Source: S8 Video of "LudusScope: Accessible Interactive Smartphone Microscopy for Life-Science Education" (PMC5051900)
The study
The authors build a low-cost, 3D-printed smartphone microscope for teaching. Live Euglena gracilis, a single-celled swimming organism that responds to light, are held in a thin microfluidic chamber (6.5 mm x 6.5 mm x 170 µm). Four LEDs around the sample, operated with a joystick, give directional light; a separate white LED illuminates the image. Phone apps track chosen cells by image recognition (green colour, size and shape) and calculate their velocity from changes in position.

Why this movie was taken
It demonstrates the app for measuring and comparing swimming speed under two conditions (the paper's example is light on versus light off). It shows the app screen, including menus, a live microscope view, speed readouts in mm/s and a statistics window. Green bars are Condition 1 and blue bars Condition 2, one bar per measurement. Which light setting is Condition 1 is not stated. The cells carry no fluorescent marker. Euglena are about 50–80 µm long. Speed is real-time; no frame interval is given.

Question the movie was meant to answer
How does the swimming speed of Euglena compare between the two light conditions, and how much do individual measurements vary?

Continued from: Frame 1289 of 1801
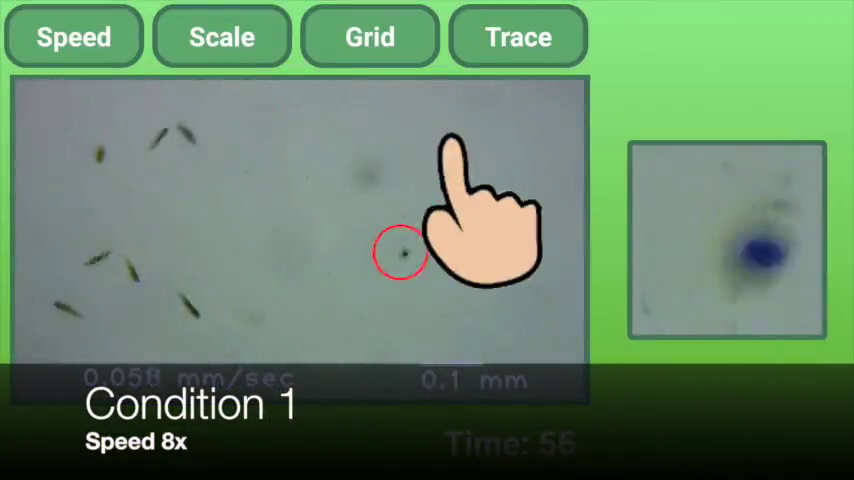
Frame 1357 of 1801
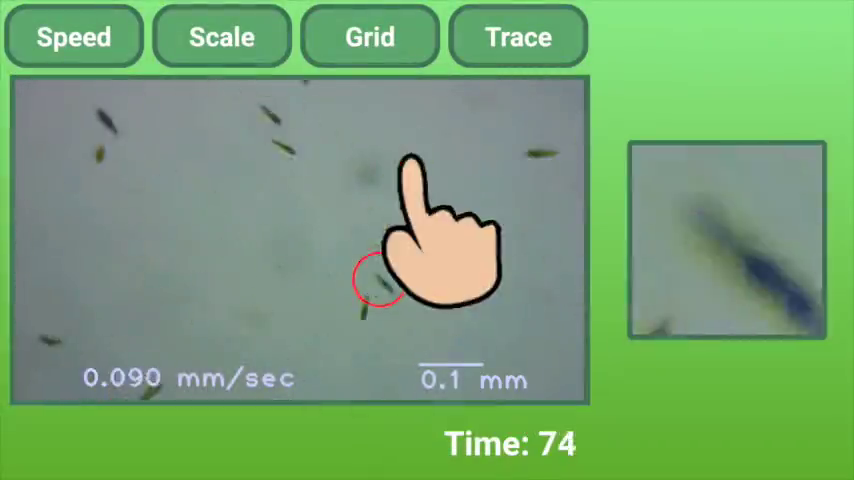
The *Euglena* population in view turns over while one cell stays behind. A swimmer at 0.1 mm/s crosses this roughly 0.9 by 0.5 mm window in 5 to 9 s, so most cells seen 18 s ago have probably been replaced from the wider chamber. The rounded cell still has not moved.

The end-on target is followed about 3 s later by a long, extended cell in the circle, which then leaves at about 0.1 mm/s in nearly the opposite direction. If this is the same cell, it turned around and levelled back into the plane, but a swap cannot be excluded. The app offers 0.052 mm/s for it, yet the next result is again numbered 4, so this slow value was not kept. Turning cells are thus left out of the comparison.

The fourth saved speed is 0.138 mm/s, making the series 0.091, 0.109, 0.128 and 0.138. Since neighbours already swam at 0.13–0.15 early on, the climb is probably which cells were picked, not acceleration. This target crossed another cell during tracking but kept its course and pace.

Cells now occupy both sides with mixed headings, so the earlier clustering was probably chance. The next target reads about 0.10 for 2 s, then a second, differently oriented cell appears in its circle at 0.090, so the tracker may have swapped cells.

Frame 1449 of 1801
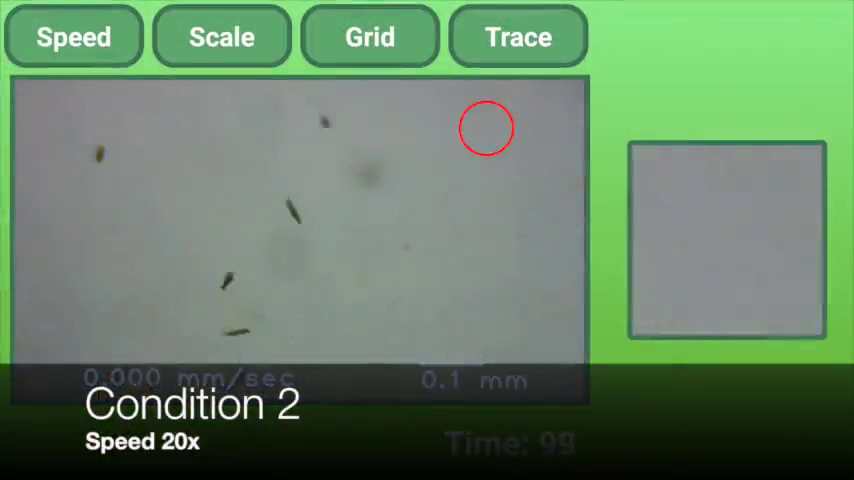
The *Euglena* keep swimming independently as the app moves from Condition 1 to Condition 2, with no visible shared response to the switch. The change prompt comes at about 85 s and the new title at about 89 s. Over the few seconds between, the background loses some short-wavelength light relative to long, by about 4–5%, and stays that way. The illumination probably changed then, although camera colour balance could shape the size of the shift and the setting is still unnamed. Headings remain mixed afterwards and cell numbers fluctuate as swimmers pass through.

The swapped target is offered as a fifth value of 0.096 mm/s, but the app asks for measurement 5 again, so it was not kept. The circle wanders only about 0.18 mm in 4 s, reads as low as 0.023, and ends on a cell pointing about a quarter turn away; its enlarged view shows chloroplasts packed in the broad body and a narrow, pale tail. The replacement swims straight down at about 0.107 mm/s, reads 0.104 and is saved as 0.097, ordinary cruising.

The first Condition 2 target reads 0.051, with a second cell close by, and is lost within about a second. This does not show slower swimming, because tracking was brief and the average lags. The rounded cell stays put across the change, so the new condition has not mobilised it.

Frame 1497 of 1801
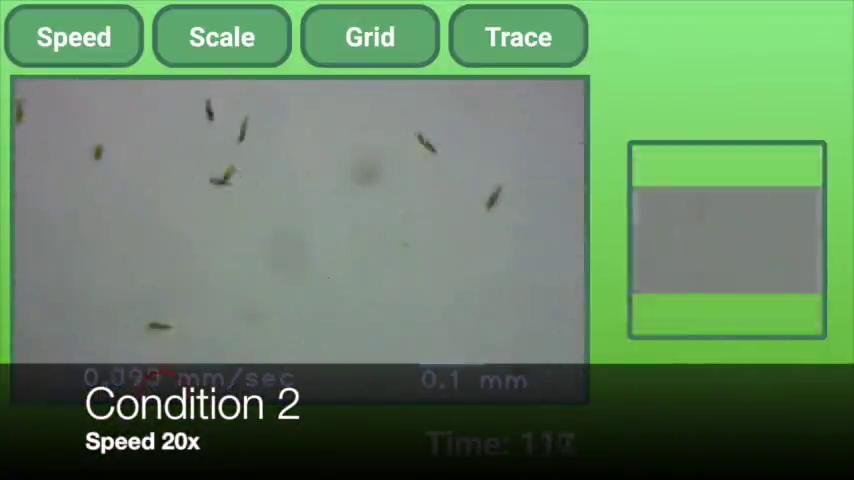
The *Euglena* continue ordinary independent cruising under Condition 2. A target reads 0.115 mm/s at about 107 s but is abandoned about a second later for another cell some 0.5 mm away. This one swims nearly straight down with its narrow end trailing and leaves past the lower edge. It covers about 0.12 mm per second, somewhat above its 0.092–0.100 readout and inside the Condition 1 range.

One cell, apparently the same throughout, lingers for about 9 s within roughly 0.1 mm instead of crossing the view. It looks short, changes orientation from second to second and is briefly a small dark spot, so it is probably turning tightly, partly along the viewing axis. In other work *Euglena* can rotate on the spot after a step to strong light (PMC5325543), but here its neighbours cruise on, so this is not a shared light response.

The proposed 0.000 mm/s for measurement 6 came from an empty circle, and "No" is highlighted, so it was probably discarded; it does not mean a cell had stopped. Visible cells rise from about five to eight or more. Light-driven accumulation is possible, but headings stay mixed and swimmers constantly exchange with the wider chamber, so chance is as likely. The rounded cell remains fixed, still unaffected by the new condition.

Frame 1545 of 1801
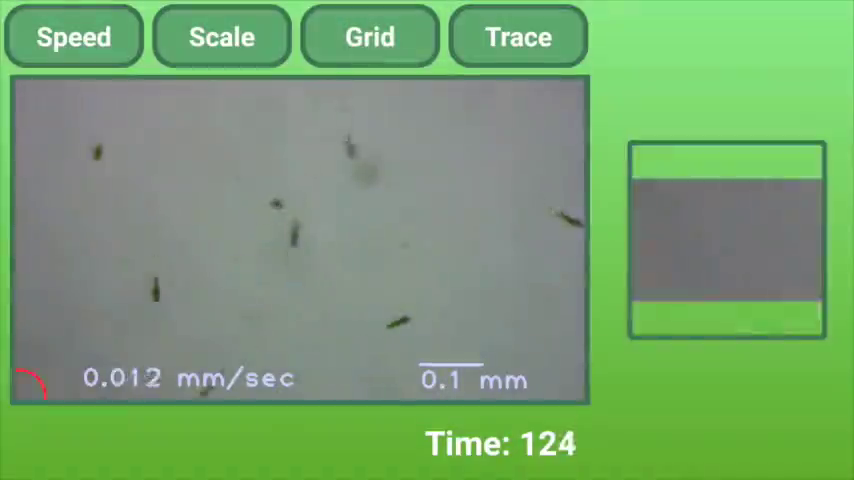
The tracked *Euglena* swims unusually fast under Condition 2, with its broad, chloroplast-rich end leading and its pale tapered tail behind. It covers about 0.31 mm between timer readings 120 and 122, roughly 0.15 mm/s, so the 0.158 falling to 0.138 on the readout is close to its real motion, and the app offers 0.138 mm/s for it. A strong flagellar beat probably drives this, but Condition 1 neighbours already reached 0.13–0.16 mm/s, so one fast cell does not show a light effect. It blurs near the corner, perhaps tilting or changing depth, and leaves; the 0.012 is then the average decaying around an empty circle.

The first Condition 2 value, 0.096 mm/s, is accepted just before, an ordinary cruising speed. Several taps in between lead nowhere: one target is badly out of focus and is lost within a second or two, still reading zero. Blur may hide the colour and shape the tracker needs, which would favour cells swimming near the focal plane.

Cell numbers fluctuate without climbing further, which weakens light-driven accumulation. Headings remain mixed and the rounded cell stays put. Apart from the app's dialog, the background is as bright as before, so the illumination seems steady.

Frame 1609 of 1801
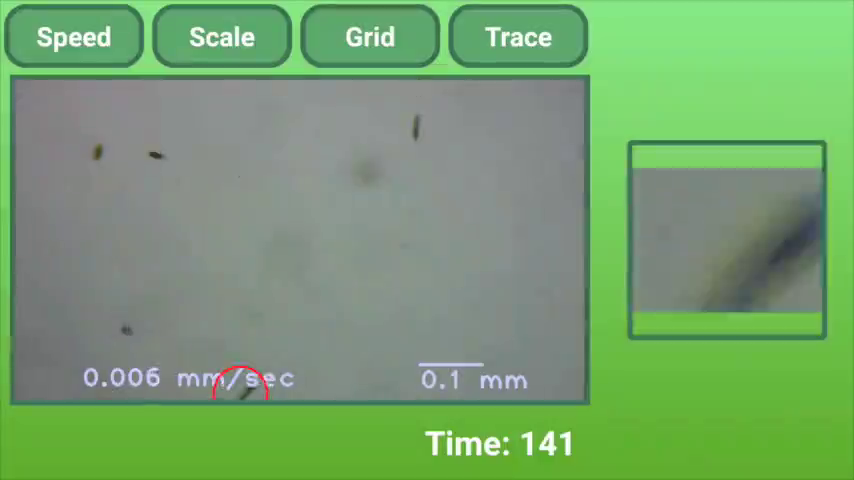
The *Euglena* still swim at ordinary cruising speeds under Condition 2. The clearest target moves toward the lower edge with its broad, chloroplast-rich end leading and pale tail behind. It covers about 0.27 mm in some 2.1 s, or 0.125 mm/s, a little above its 0.112 readout and the 0.108 the app then offers; a steady flagellar beat would produce this. An earlier target, with a similarly extended body, makes about 0.11 mm/s, reads 0.105 and is offered as 0.100. As in Condition 1, the app's values run slightly below the paths, so this bias is shared by both conditions. All fall inside the 0.091–0.138 range saved for Condition 1, so cell-to-cell differences still look larger than any light effect.

The 0.006 now shown is not a slow cell. The target has left the view, and the blurred body in the circle is probably another cell passing through while the average decays.

Visible cells fall from about nine to five, further weakening light-driven accumulation. Tracked cells often head toward the lower edge, but others point elsewhere, so selection by the user could explain this. The rounded cell stays put.

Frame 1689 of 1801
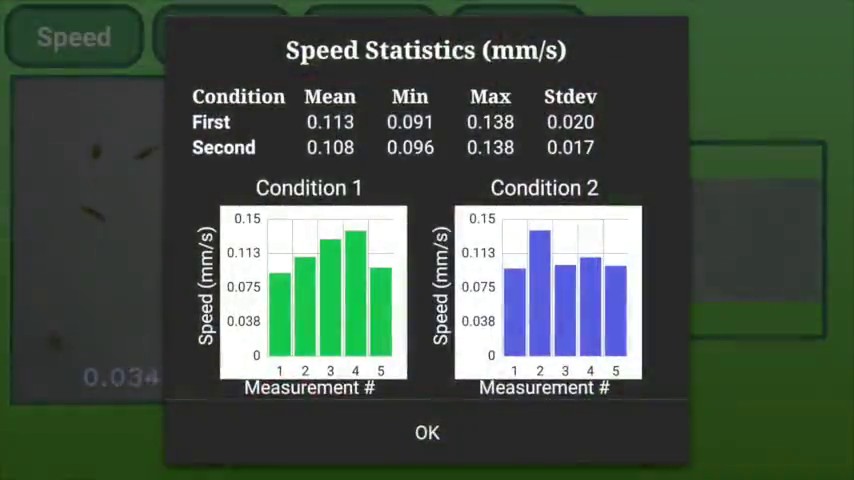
The *Euglena* swim at essentially the same speed in both conditions. The means are 0.113 ± 0.020 and 0.108 ± 0.017 mm/s (SD, five measurements each), with ranges of 0.091–0.138 and 0.096–0.138. The 0.005 gap is under half its standard error, roughly 0.012, so differences in beat, tilt and cell choice swamp it. Five cells per condition could still miss a change of about 25%. Light may steer these cells without changing their pace, but the unnamed settings and absence of clear shared steering leave that untested.

The last target swims tapered tail trailing, covering about 0.3 mm in 3 s. Its saved 0.099 therefore reflects real flagellar cruising. Condition 1's fifth bar falls back to about 0.097, confirming that the earlier climb was not progressive acceleration.

The short, rounded cell is still in place as the window opens, while swimmers keep passing it. It has outlasted both light conditions without swimming off, which fits attachment or inactivity rather than a response to either light.

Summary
*Euglena* swim by beating an anterior flagellum; in other work, the body rolls about once a second as it advances, helping the cell sense light direction (PMC11588070). Neither flagellum nor light response was resolved here.

From the first seconds, most cells cruised independently at about 0.1 mm/s, the broad, chloroplast-rich end leading and the pale tail trailing. Individual cells held their pace for seconds, but neighbours ranged from about 0.045 to 0.16 mm/s under the same illumination. Cells crossed without visible recoil. A few turned sharply: one stalled, shortened and made a U-turn around 34–37 s, another swung in place near 27–29 s, and a tracked cell probably turned end-on near 56 s. Mixed headings and a stationary short cell argued against bulk flow.

The app asked for the new condition at about 85 s, and the background's colour balance shifted slightly and lastingly before about 91 s, so the illumination probably changed then. Swimming continued at similar speeds, including one fast cell near 120–122 s, without clear shared steering or sustained accumulation. The final statistics, shown after 152 s, overlapped broadly. Readouts lagged and decayed around empty circles, so low values did not mean that cells stopped.

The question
Partly answered. Frame 1689 gives 0.113 ± 0.020 mm/s for Condition 1 (range 0.091–0.138) and 0.108 ± 0.017 for Condition 2 (0.096–0.138; SD, five measurements each). Individual measurements vary by about 16–18% of the mean, far more than the 0.005 difference, so the movie shows no detectable speed change. The paths of the ten saved cells agree, averaging about 0.12 mm/s in each condition; the app's values run roughly 10% low in both. All swimmers that could be followed from second to second in the speeded-up parts also have medians near 0.12 mm/s in both conditions. This cannot establish equality: samples are small, different cells are chosen, and the light settings are unnamed. At least two results were not kept, including a turning or swapped target at 0.052 mm/s (frame 1293), so the saved values miss slow and turning cells and understate the population's variation. In the authors' tracing movie (S5) a single side LED aligned many cells at once; no comparable alignment appears here, which suggests that neither condition strongly steered the cells.

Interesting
1. Two different extended cells stayed at about 0.045–0.06 mm/s, one from about 17 to 29 s and another from about 28 to 34 s, while neighbours swam twice as fast. This could mean a weaker beat or different physiological state. I am confident they were slow, but not why. High-speed imaging of beat frequency and rolling, with repeated tracking of individuals, would test this.

2. Several cells shortened or blurred while changing heading, and one reversed course within about 3 s (frames 1113–1217). A switch to a turning flagellar beat, known from other work (PMC11588070), with tilting in depth is likely; body contraction could contribute. Because a cell also lingered and turned in Condition 2 (about 102–111 s), such turns may be spontaneous. Three-dimensional tracking with flagellar imaging would separate these.

3. A short, rounded cell stayed within a few micrometres of one place from about 11 s to the end while others swam past. It could be attached, dormant or damaged; persistence is clear, cause is not. Gentle flow, a viability dye and longer observation would test these possibilities.

